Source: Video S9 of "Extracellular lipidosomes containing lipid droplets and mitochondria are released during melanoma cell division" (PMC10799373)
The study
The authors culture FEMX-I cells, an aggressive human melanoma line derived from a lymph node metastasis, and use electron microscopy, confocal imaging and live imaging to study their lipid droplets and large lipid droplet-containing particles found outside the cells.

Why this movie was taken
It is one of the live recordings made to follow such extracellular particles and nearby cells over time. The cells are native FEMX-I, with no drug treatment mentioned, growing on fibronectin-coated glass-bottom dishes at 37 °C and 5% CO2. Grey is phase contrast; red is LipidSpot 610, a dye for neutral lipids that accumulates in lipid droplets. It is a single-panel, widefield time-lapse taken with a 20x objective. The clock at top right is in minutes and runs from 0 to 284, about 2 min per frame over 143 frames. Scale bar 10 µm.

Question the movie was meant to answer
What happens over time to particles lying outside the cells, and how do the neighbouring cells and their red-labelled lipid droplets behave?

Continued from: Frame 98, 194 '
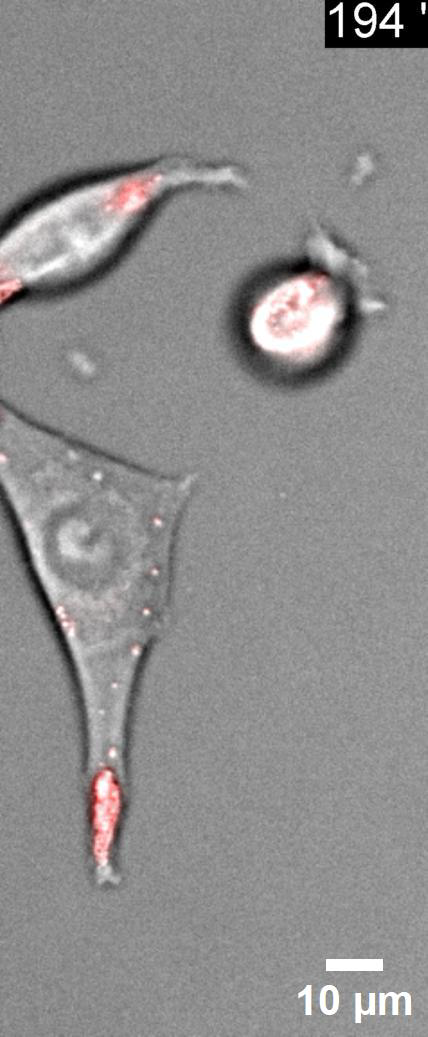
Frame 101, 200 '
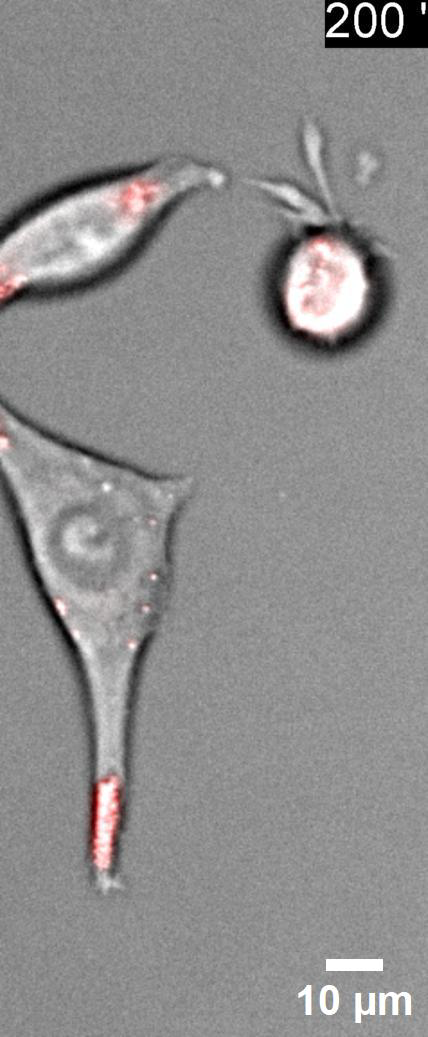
The smaller cell spreads a large front, then cannot hold it. Its forked ruffle broadens at 196 min and by 198 min is a thin lamella about 15 µm long, probably built by branched actin; the body tapers toward it and a few droplets enter its base. By 200 min the sheet has collapsed into two narrow processes and the droplets are back in the rounded body, which still gained about 8 µm. Weak adhesion under contractile tension would fit. The lamella reaches a small irregular body without evident LipidSpot, then leaves it behind, so contact here did not bring uptake.

As the cell body moves off the place where the original particle lay, the substrate there is bare by 200 min. The particle was therefore not left behind under the cell; it travels with the cell, inside or attached, or has floated away.

The edge cell's tip shortens by about 4 µm, mostly by 196 min, before the new process points toward it, so contact-triggered retraction is unlikely.

In the central cell, droplets in the neck approach the base cluster and are no longer separate by 200 min, probably joining it by motor transport or flow. The small particle drifting between this cell and the edge cell moves about 9 µm toward the central cell, then disappears from view; it was not firmly attached, and its fate is unknown.

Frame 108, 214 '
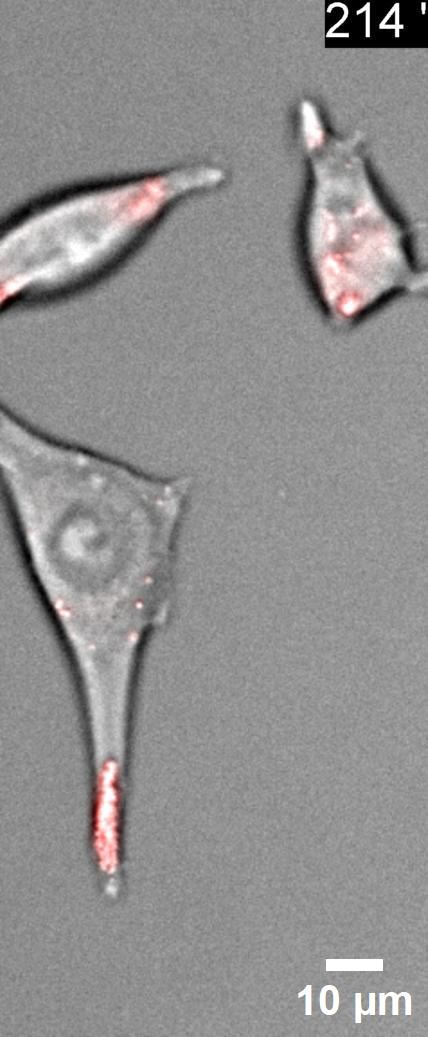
The smaller cell has got its grip back and is spreading out of its rounded state without dividing, so mitosis can now be set aside. Its two thin processes draw together by 204 min, and by 208 min a branched sheet caps a tapering body that has lost most of its phase brightness as it flattens. Probably new adhesions now hold against contraction. The sheet's side arms retract by 210 min, and a side corner grows into a process by 212 min, leaving the cell with competing ends.

Its droplets sort as it spreads: some enter the front neck by 208 min and reach the new process's base by 214 min, while another group stays at the rear. The flattened body shows nothing distinguishable as an engulfed particle. The irregular body beside its front is no longer separate by 210 min; its fate is unclear.

The edge cell's droplets stretch about 3 µm into its taper, while the central cell's base cluster lengthens slightly toward the nucleus.

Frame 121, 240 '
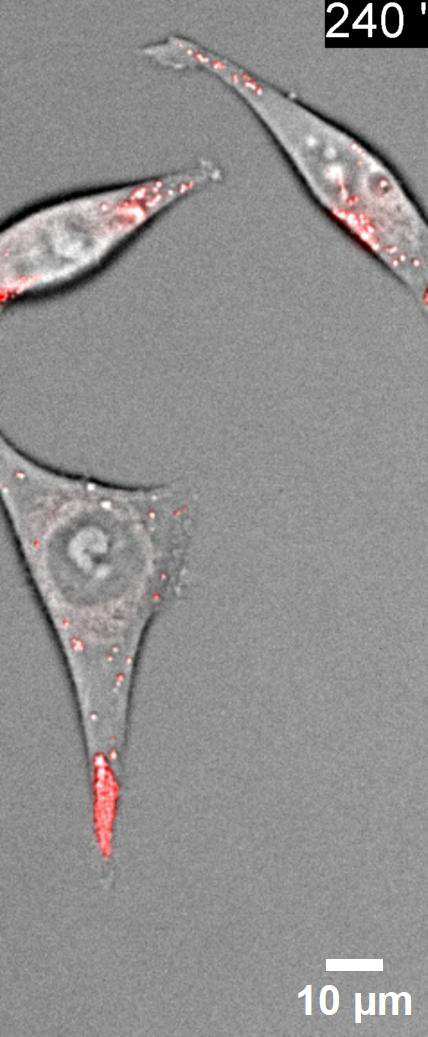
The smaller cell has settled its competing ends into a stretched spindle. Its old rear corner lets go by 218 min and its droplets swing about 12 µm toward the former side process, aligning the body between two pulling ends. The front then advances roughly 30 µm overall, fastest after 236 min, ending as a thin sheet with droplets strung behind it. The flattening body reveals nucleoli, and droplets line one flank beside the nucleus, probably displaced by it.

From about 228 min a round, phase-dark body emerges inside this cell and sharpens by 236–240 min, 4–5 µm wide with a LipidSpot-positive spot at its centre. Its size matches the lost extracellular particle. In a companion recording of these cells, a lipid-bearing particle covered by a side process is followed within minutes by a similar dark, LipidSpot-positive body inside the cell. Here the thick rounded body could have hidden it for the preceding hour. Uptake is therefore the favoured reading, although a vacuole beside or around one of the cell's own droplets is not excluded.

The central cell's freed flank ruffles at 228 min, then spreads into a thin lamella containing droplets, while its nucleus stays put. Neck droplets appear to approach the base cluster at about 1 µm/min, consistent with motor transport, as the cluster retreats slightly.

The edge cell's droplets enter its process as its tip ruffles; sharper focus makes them easier to resolve.

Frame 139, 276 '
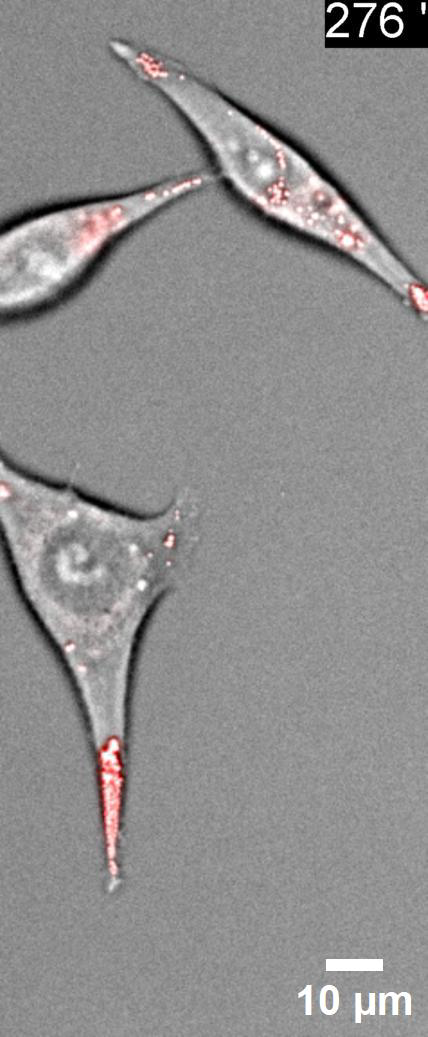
The smaller cell is moving its nucleus up into its long front process, which evens out the spindle. Its nucleoli advance steadily by about 14 µm, while the tip first collapses to a bulb, surges roughly 9 µm between 252 and 258 min, then slips partly back. The rear droplet cluster holds after 252 min, so the rear stretches into a neck, probably under actomyosin tension. Droplets spread from the flank behind the nucleus, and a string lines its rear border, perhaps associated with perinuclear ER.

The round body travels about 11 µm with this cell and stays intact, which supports an internal compartment; phagosome and vacuole both remain possible.

The smaller cell's body also comes up against the edge cell's nearly stationary tip, and by 270 min a fine thread joins them. The edge cell's droplet cluster retreats about 6 µm, leaving droplets in single file in its process; no lipid transfer is visible.

In the central cell, neck droplets thin out as the base cluster lengthens, consistent with joining it, while the flank lamella narrows to a corner.

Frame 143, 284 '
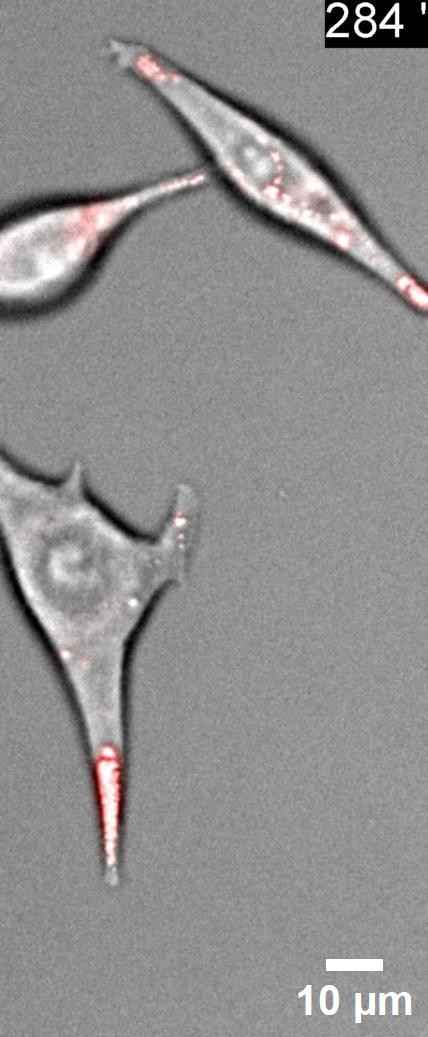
The central cell remains pulled out between several ends while its nucleus holds still. Its flank lamella contracts into a hammer-shaped corner as the edge above it draws inward by about 3 µm, probably under actomyosin tension between adhesions. A droplet group stays at its base until 282 min, then moves roughly 3 µm into one arm by 284 min, so droplets again enter membrane already extended. A short spike on the same side thickens and persists. In the neck, small bodies appear at 278 min and move toward the base cluster, consistent with motor transport or flow.

The smaller cell's nucleus has stopped advancing; its front only ruffles and its rear cluster draws in by about 2 µm. The round body stays with the cell but blurs, probably with focus, so it gives no new evidence on phagosome versus vacuole. The thread to the edge cell is no longer distinct, and no lipid transfer is visible.

The original particle thus stayed intact and in place until cell contact around 160 min, then left its site with that contact. Uptake by the smaller cell is the best-supported outcome, but the movie does not prove it.

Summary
These melanoma cells migrate by repeatedly extending actin-driven ruffles, then pulling nucleus and rear behind them, while their LipidSpot-labelled droplets stay mostly clustered near the cell ends. The smaller cell crosses its neighbour during the first 32 min and advances along its flank until about 122 min. The central cell withdraws its tail droplets by 62 min, leaving a thin strand until about 96 min, then rebuilds a protrusive end there from about 112 min and stays stretched around a nearly still nucleus. The smaller cell reaches the extracellular particle at 146–150 min and engages it by 160 min. Its tail recoils about 50 µm between 162 and 164 min, probably through sudden adhesion failure under tension. The cell then stays rounded but motile, turns its front repeatedly, and respreads by about 214 min without dividing. By 284 min it is a spindle with droplets at both ends. Membrane usually advances first and droplets follow, carried by cytoplasm, motors or both.

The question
The movie answers partly, and favours uptake. The original particle, about 4.5 µm wide, stays intact and within about 1 µm of its place for 160 min, and whenever focus allows (0, 40, 138 min) it shows two LipidSpot-positive spots. A ruffled sheet meets it at 160 min. By 162 min it has left its place, and a round body lies against the cell front until 166 min. The place is bare at 168 min and again at 200 min after the cell has passed over, so the particle was not left behind. A round, phase-dark body of matching size with a LipidSpot-positive centre shows inside that cell from about 228 min and travels with it. In a companion recording of these cells, a particle covered by a side process is followed within minutes by a similar body inside the cell. Melanoma lines are also known to engulf whole cells [PMC10453162]. Uptake is still not proven: the cell is too thick to see into for about an hour after contact, the particle could have floated away, and the body could be a vacuole. The particle's origin and any lipid transfer are not shown. Neighbouring cells' behaviour is clear: they keep migrating, and their droplets cluster, string out and regroup as protrusions form and retract.

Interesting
First, droplets gather at both protrusive ends and often enter membrane after it extends. This could supply lipid or energy locally, or merely reflect flow and trapping. The pattern is clear, its purpose speculative. Brief microtubule depolymerisation or dynein/kinesin inhibition, with fast droplet tracking, would separate transport from flow.

Second, the smaller cell probably crawls beneath its neighbour instead of turning away, suggesting weak contact inhibition of locomotion. I am moderately sure of the crossing, less of the layering. Confocal stacks of differently labelled membranes would show which cell is underneath; many filmed collisions would show whether this is typical.

Third, the cell recoils and rounds just after engaging the particle. Tail release probably causes this, but engulfment could contribute by drawing membrane and actin to the front. In the companion recording the engulfing cell stays elongated, so uptake does not by itself require rounding, though that particle was smaller. Two events cannot settle the link. Beads of similar size with a pH-sensitive dye, an actin reporter and traction force microscopy, compared with bead-free cells, could test both uptake and recoil.

